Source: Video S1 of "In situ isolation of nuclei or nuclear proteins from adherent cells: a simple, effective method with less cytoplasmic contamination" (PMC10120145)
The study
The authors work on isolating nuclei or nuclear proteins from cultured cells while the cells are still attached to the dish, using detergents. They test what the nonionic detergent Triton X-100 and the anionic detergent SDS do to different parts of the cell.

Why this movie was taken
It is a live time-lapse to follow changes that still snapshots cannot show. The cells are HUVECs (human umbilical vein endothelial cells). Mitochondria are stained with MitoTracker (red) and nuclei with Hoechst33342 (blue), overlaid on a grey transmitted-light image (probably DIC, as in the paper's related figure). It is a single panel showing one field. Triton X-100 (0.1%) is added first, marked "Inject Triton" at 0 s, and SDS (0.2%) is added later in the same recording; the time of the SDS addition is not given in the text. A clock in seconds is printed in the frames, from 0 s to 696 s in the first and last usable frames. Scale bar 20 µm.

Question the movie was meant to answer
What, if anything, happens to the cell outline, the mitochondria and the nuclei during each of the two detergent treatments, and when?

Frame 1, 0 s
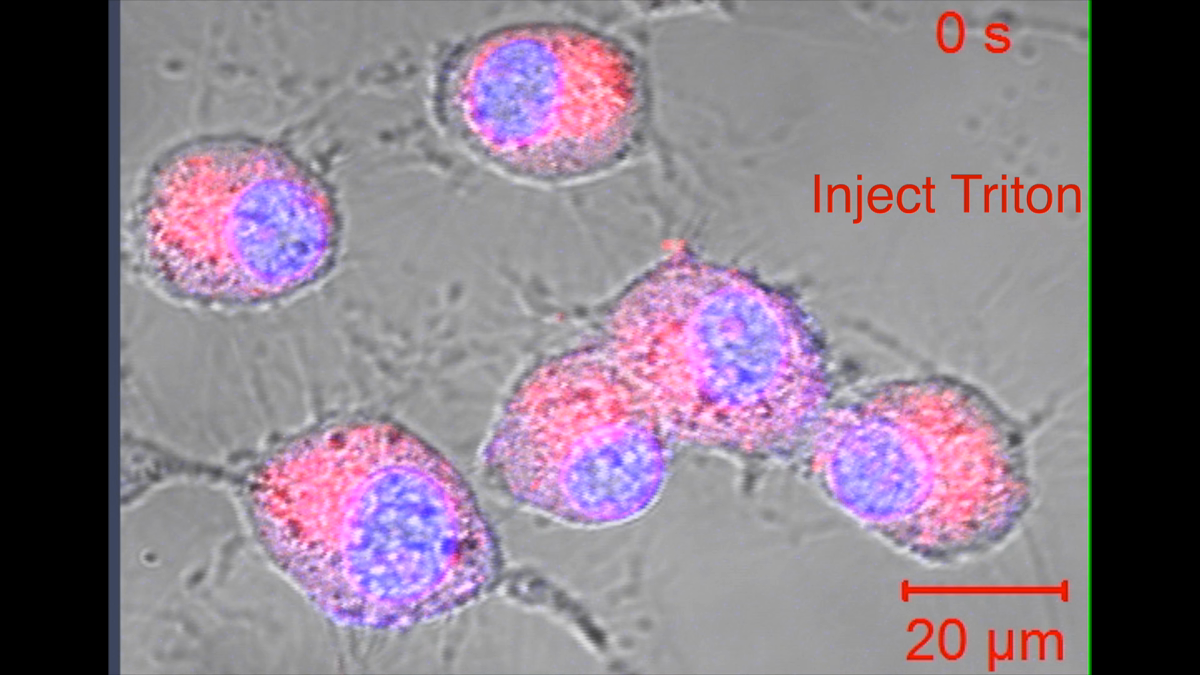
These six human endothelial cells are each bounded by a plasma membrane, which encloses mitochondria and a nucleus with its double envelope, supporting lamina and chromatin. Hoechst marks the DNA. MitoTracker enters mitochondria driven by their membrane potential, although how well it stays there after that potential is lost depends on the dye variant. The two detergents probe what holds these compartments together. In other cells, Triton X-100 dissolves lipid bilayers but leaves much of the cytoskeleton, lamina and chromatin, whereas SDS also unfolds proteins and breaks their contacts.

At the moment of Triton injection the cells still look whole: each has a continuous outline, cytoplasm packed with granular MitoTracker signal, and a smooth oval nucleus about 12-18 µm long. The mitochondria crowd to one side of an off-centre nucleus. MitoTracker also forms a thin ring around the nuclei and lights compact patches inside several of them, probably dye in envelope or perinuclear membranes and in nucleoli; weak Hoechst signal fills the cytoplasm too. Neither dye is therefore strictly confined to its target. Attached HUVECs are usually flat and spread, but these have compact bodies about 25-30 µm across, with thin fibres and processes still running over the dish. They have probably contracted while remaining anchored, from sparse culture, handling or very early detergent action; a single frame cannot separate these.

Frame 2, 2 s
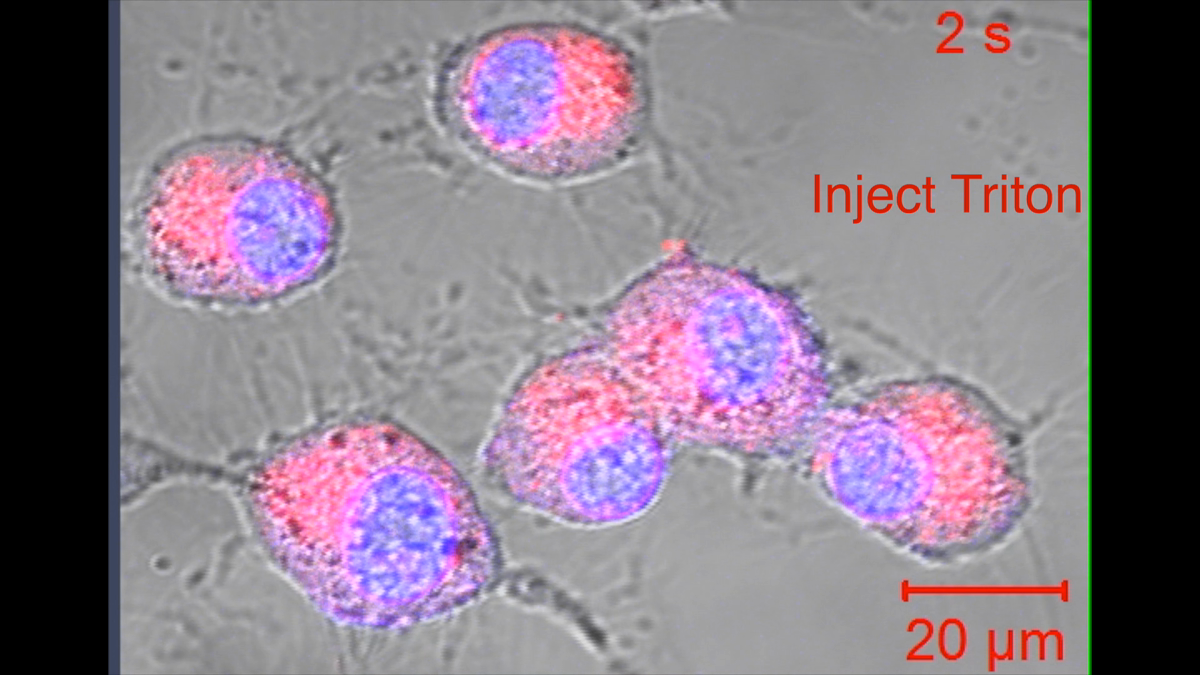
The cells have not visibly responded two seconds after the Triton mark: all six keep their outlines, granular MitoTracker signal and smooth Hoechst-stained nuclei, and even the dark vesicle-like bodies near the edge of the largest cell stay in place. This suggests that their membranes have not yet been extensively dissolved, though small leaks to ions or proteins would not show here.

The detergent probably still has to mix through the medium to reach the cells. In model membranes, Triton first inserts into the bilayer and makes it leaky, and breaks it into mixed micelles only once enough has accumulated, so a short delay is expected even above its micelle-forming concentration. The cells' compact shape is not tightening further, which slightly favours contraction before injection over very early detergent action.

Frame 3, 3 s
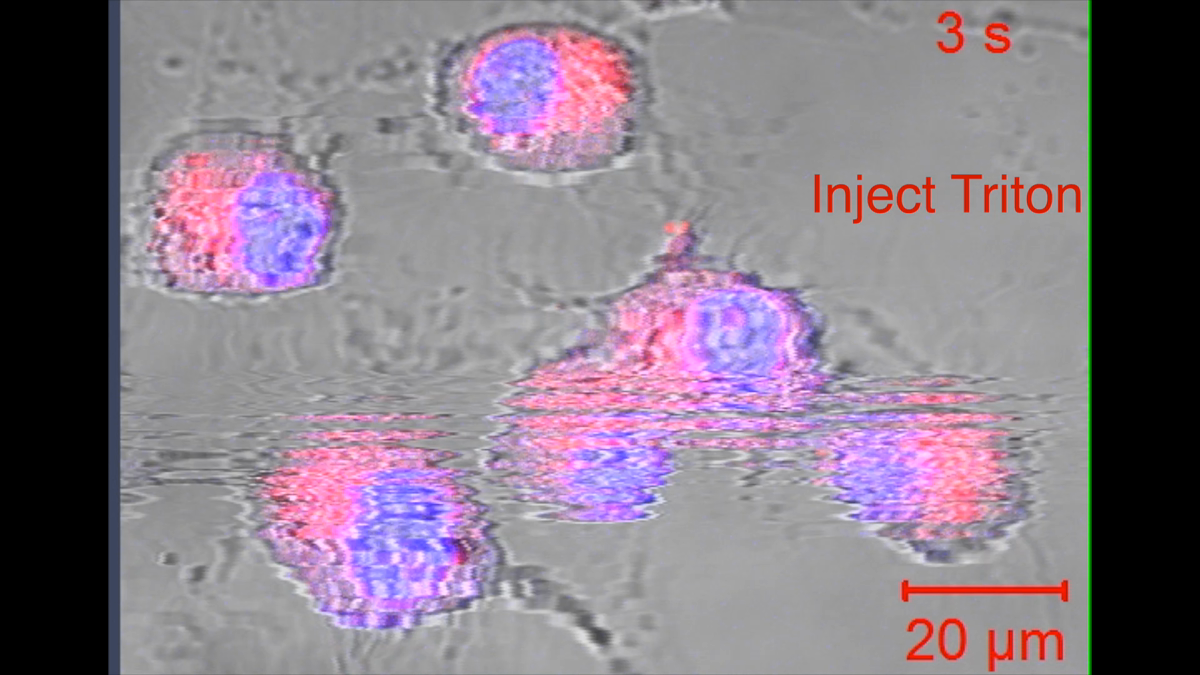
The cells are probably meeting the physical act of injection here, and show no clear detergent response yet. Cell edges, nuclei and the fibres on the dish are all torn sideways together along the same scan lines, as happens when the dish or stage is jolted during a line-by-line scan. The jagged outlines and striped nuclei are therefore not blebbing, membrane rupture or chromatin rearrangement.

The six cells keep roughly their positions, so their adhesions withstand the disturbance, and each still holds MitoTracker signal beside a Hoechst-stained nucleus. No wholesale loss of mitochondrial dye or DNA has occurred, though finer changes in the membranes cannot be judged through the distortion.

This timing revises the previous note: if the jolt marks delivery, the calm at 2 s may simply precede exposure, rather than show a lag while Triton mixes and enters the bilayer.

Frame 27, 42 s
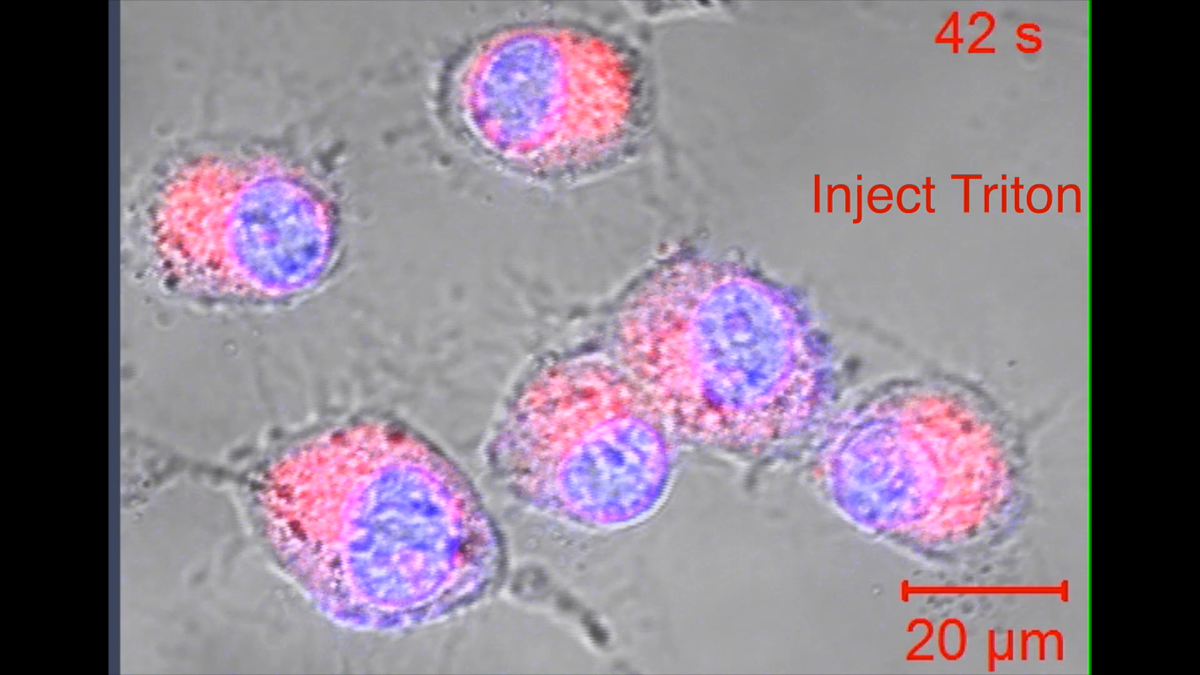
The plasma membranes are probably starting to give way, late in this interval. The cells stay sharply outlined until at least 35 s. By 42 s their edges have become ragged and softer, with tiny vesicle-like beads at the margin of the upper cell in the touching group and fine granules beside its right-hand neighbour. Triton has probably accumulated in the bilayer enough to make it vesiculate and begin dissolving. Swelling or blebbing through a leaky membrane could look similar, and a slight focus shift may add to the softening.

The interior lags behind: MitoTracker still fills the mitochondrial regions at nearly its starting strength, and the Hoechst-stained nuclei keep their size and oval shape. The outer membrane meets detergent first, and the lamina and chromatin do not depend on lipid for their form.

A second disturbance, weaker than the jolt, comes at about 24-28 s, when the transmitted light flickers and all the cells shift together by about 0.2 µm. Either moment could be when the detergent reached the field, so the lag before the edges fail is about 15 to 40 s, and mixing and bilayer loading can both fit within it.

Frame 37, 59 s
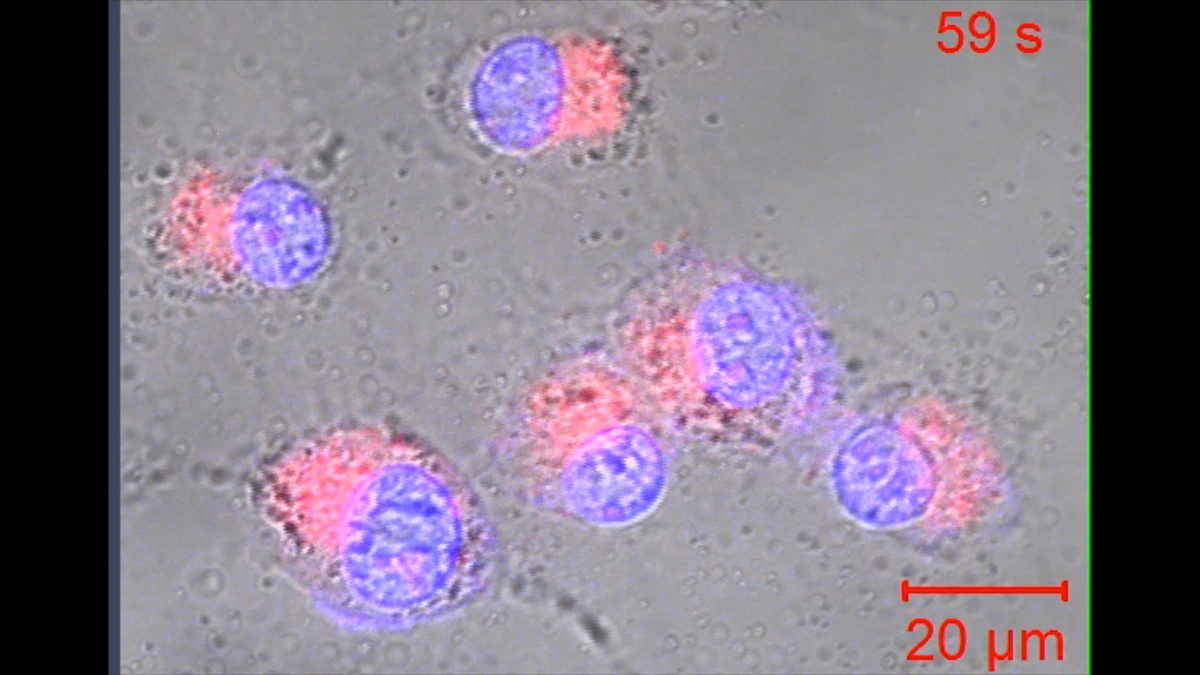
The plasma membranes are now breaking down across all six cells, which strengthens the earlier reading of Triton dissolution over swelling or focus shift. Cell outlines lose continuity from about 46 to 50 s, and by 59 s only ragged, granular margins remain. Small round vesicles meanwhile multiply over the dish, probably bilayer fragments resealed or shed before becoming micelles. The fine fibres on the dish also fade, consistent with membrane-covered processes.

Mitochondria follow more slowly: MitoTracker thins and shrinks toward the nucleus. Compared with 42 s, the right-hand cell of the touching group keeps only about half and the left isolated cell about 60%, while the largest cell keeps about 80% and the lower touching cell about 90%. Weak MitoTracker and Hoechst signal rises in the medium at the same time, so dye is leaving the cells. What remains is still clumped, so detergent has probably not fully dissolved these organelles, or dye is bound to proteins held in the cytoskeletal remnant. The MitoTracker rim around several nuclei also fades, suggesting loss of adjacent mitochondria or perinuclear membrane.

The nuclei stay in place with nearly unchanged size and outline, as expected if lamina and chromatin resist Triton; the state of their envelope membranes is not resolved here.

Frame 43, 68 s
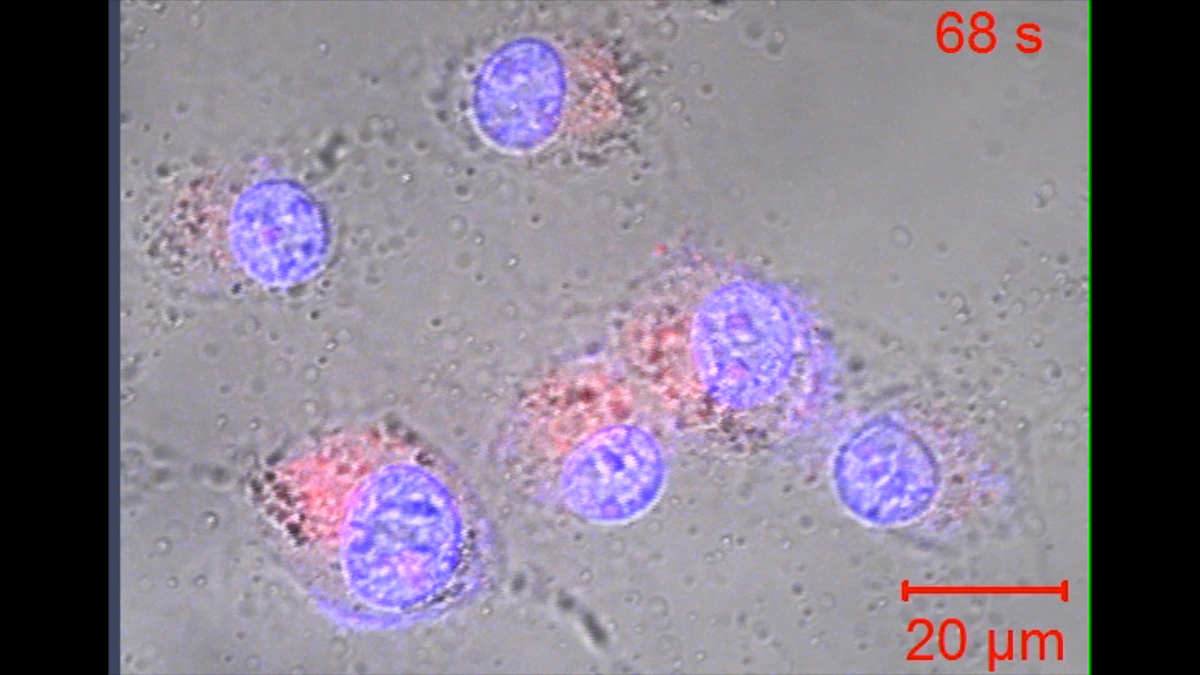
The mitochondria are now losing their MitoTracker rapidly, the second step after the plasma membrane. The right-hand cell of the touching group fades first, nearly emptied by about 65 s. The two isolated upper cells follow, left before right, and by 68 s hold only 15-20% of their 42 s signal, in faint grains. The other two touching cells and the largest cell dim more slowly and together, each still holding about 55-60%. Such differences within one field argue against bleaching and suggest unequal detergent access or membrane load.

MitoTracker signal in the medium climbs while the cells empty, which shows that dye is being released and not merely bleached. Triton has probably reached the mitochondrial membranes and freed the dye by dissolving them. Loss of membrane potential alone could also release a poorly retained dye, so dye loss does not prove that the organelles are gone. Dark granules stay where the cytoplasm was, probably held in a detergent-resistant cytoskeletal remnant.

The nuclei remain anchored with the same oval outlines, so the nuclear scaffold is outlasting this mitochondrial change.

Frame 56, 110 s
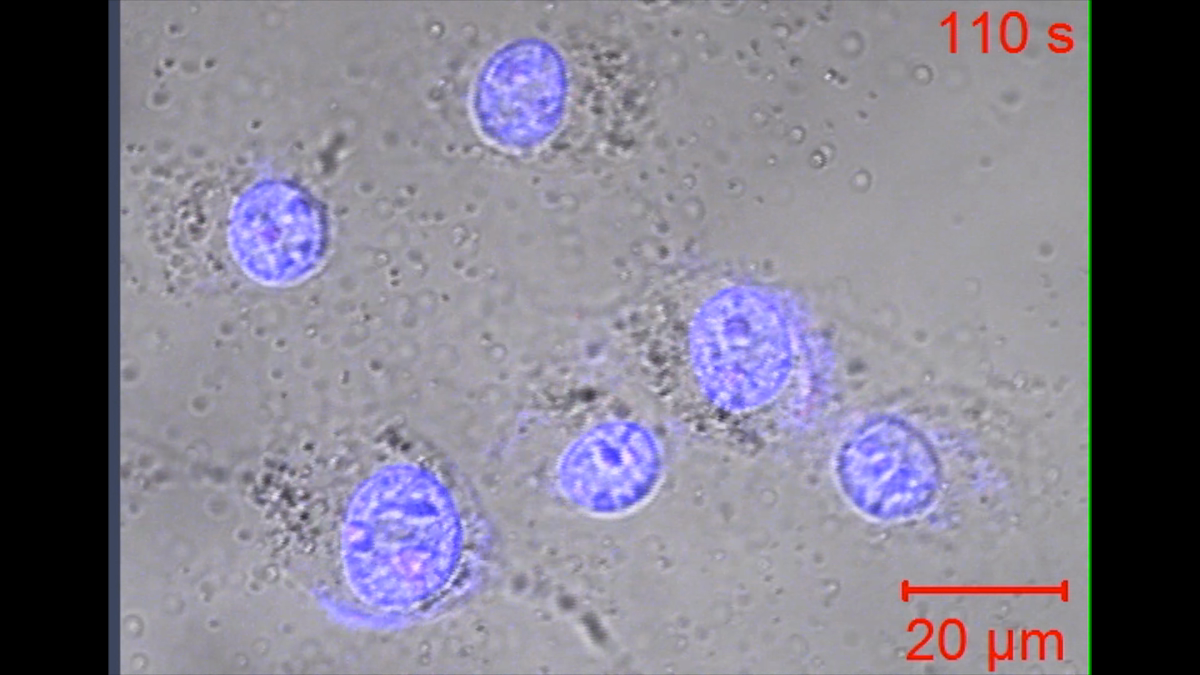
The mitochondria finish losing their MitoTracker, leaving each nucleus beside a dye-free, granular cytoplasmic remnant. The dye falls steeply until about 79 s. The three slow cells, the largest and its two touching neighbours, keep 7-8% to 88 s, and the cytoplasm is essentially clear at 110 s, the next time recorded. Every cell thus reaches the same end, the right-hand and isolated cells some 10 to 15 s before the others, as expected if Triton loads their membranes unequally. Such rapid clearance makes firm binding of most dye to the cytoskeletal remnant, suggested at 59 s, unlikely.

The MitoTracker patches present inside some nuclei since the start outlast the mitochondria, notably in the largest, perhaps as dye bound to nucleolar RNA or protein. Their survival further argues against simple bleaching. Dark granules also remain. Faint Hoechst-channel crescents beside some nuclei are what is left of the weak Hoechst signal that filled the cytoplasm before Triton, probably dye held on RNA, protein or residual membrane, though their identity is uncertain.

The nuclei stay anchored, without clear swelling, and their internal granularity remains visible in transmitted light. Nuclear organization therefore outlasts MitoTracker loss, probably supported by the lamina even if the envelope's lipids are dissolved.

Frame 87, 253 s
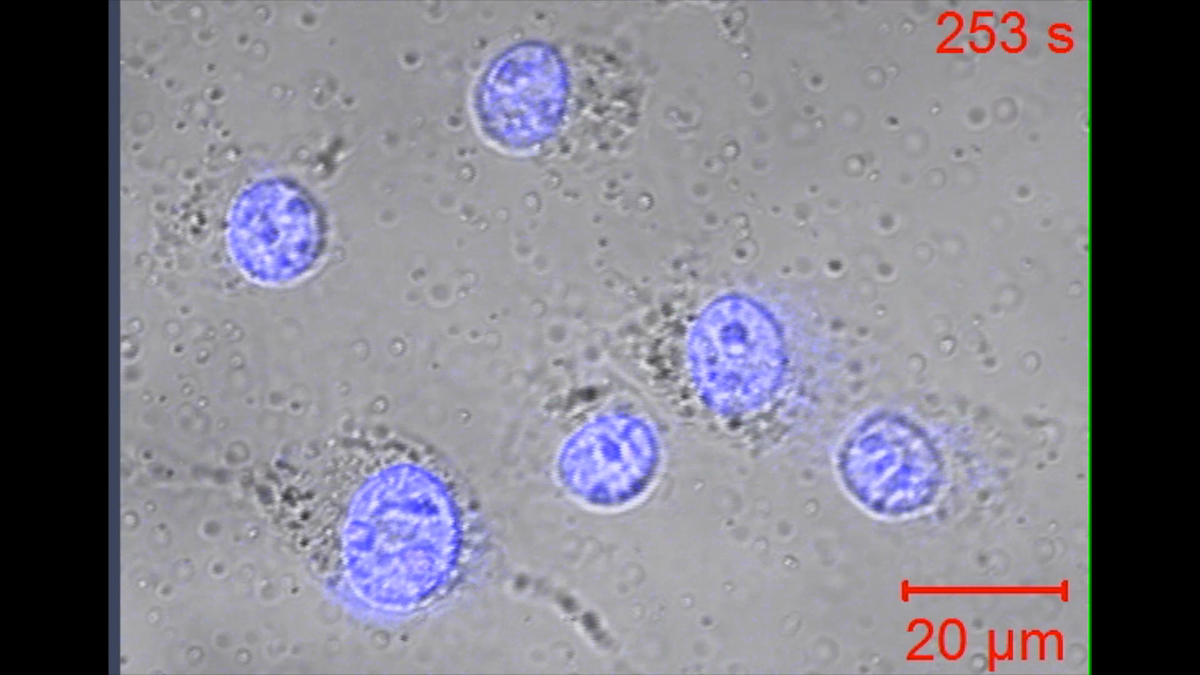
The cells have reached a near-plateau in Triton: the fast membrane and mitochondrial losses are over, and a detergent-resistant skeleton remains, with only slow leaching from it. The small MitoTracker patches inside nuclei fade gradually, and the largest nucleus loses its last trace between about 206 and 253 s. This looks like weakly bound dye unbinding, though bleaching could contribute, so their earlier survival is weaker evidence against bleaching than I suggested. The Hoechst-channel crescents beside several nuclei also blur and dim into a granular haze, perhaps as residual perinuclear material loosens.

The dark granules mostly stay beside their nuclei, and a fine strand between two touching cells becomes clearer, possibly a cytoskeletal remnant or old cell border. Those two nuclei shift by only about 1 µm, so they are still tethered.

All six nuclei keep their outlines and internal refractive pattern for more than two minutes after MitoTracker clears. Nothing here suggests SDS, which should attack the protein contacts Triton spares, has acted yet.

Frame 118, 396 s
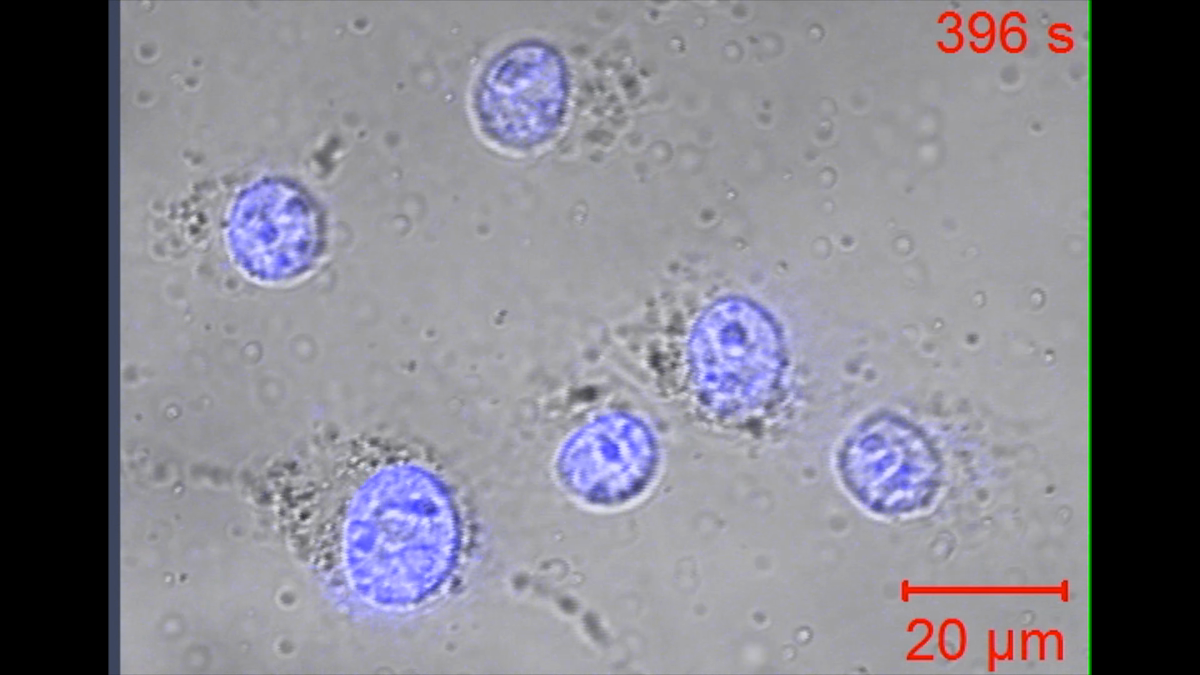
The detergent-resistant remnants stay on their plateau, with no sign of SDS, even when the medium moves over them. Streaking particles at 280 s show a brief flow, and it sweeps away much of the loose material: the small round vesicles over the dish drop by more than half by 285 s and then stay at about that number. They are therefore mainly washed off or carried out of focus here, and a steady conversion into micelles is not needed to explain their loss.

All six nuclei keep their position, size, oval outline and internal refractive pattern through this flow, so whatever still supports the chromatin, probably the lamina and its protein contacts, withstands more than six minutes since the Triton mark. The granular Hoechst-channel haze beside the touching cells' nuclei also thins, consistent with loosely held material leaching away, while most dark granules and the strand between two cells remain attached.

Hoechst signal falls by about a fifth to a third after the flow, until about 327 s, in five nuclei, most in the uppermost, and then stops falling; the largest is too bright on the display to judge. A drop that begins with the flow and then levels off suggests loss of free dye or a small focus change more than steady bleaching or DNA release.

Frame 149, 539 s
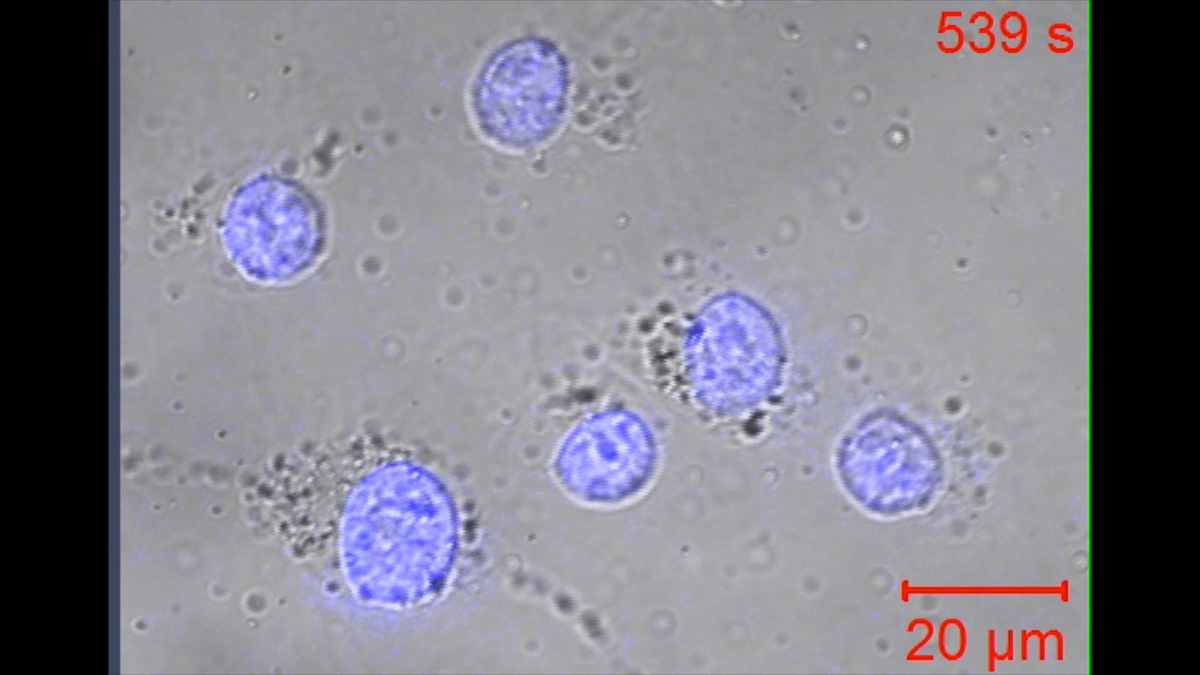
The nuclei remain anchored and oval with little change in size, so their supporting scaffold still holds, but their interiors begin to look more even in transmitted light. In the upper touching cell, a dark rounded body, probably a nucleolus because MitoTracker marked the same place before Triton, fades between about 396 and 455 s. Five nuclei, including the lower touching one, lose about a fifth to a third of their internal contrast by 539 s, and the largest loses least. This could reflect slow extraction of nucleolar and other nuclear protein, although a small focus drift would soften texture too. It weakens the earlier view that nuclear organization fully outlasts Triton. Hoechst does not report this change, because its intensity drifts up and down without a lasting loss.

Beside the upper touching nucleus, fine granules give way to fewer, larger, rounder bodies, perhaps residual lipid or insoluble material coalescing.

Loose particles appear as streaks at 400 s and again at 515 and 524 s, so the medium flows more than once while the nuclei stay tethered. By 539 s no nucleus swells or dissolves, so SDS action is not evident.

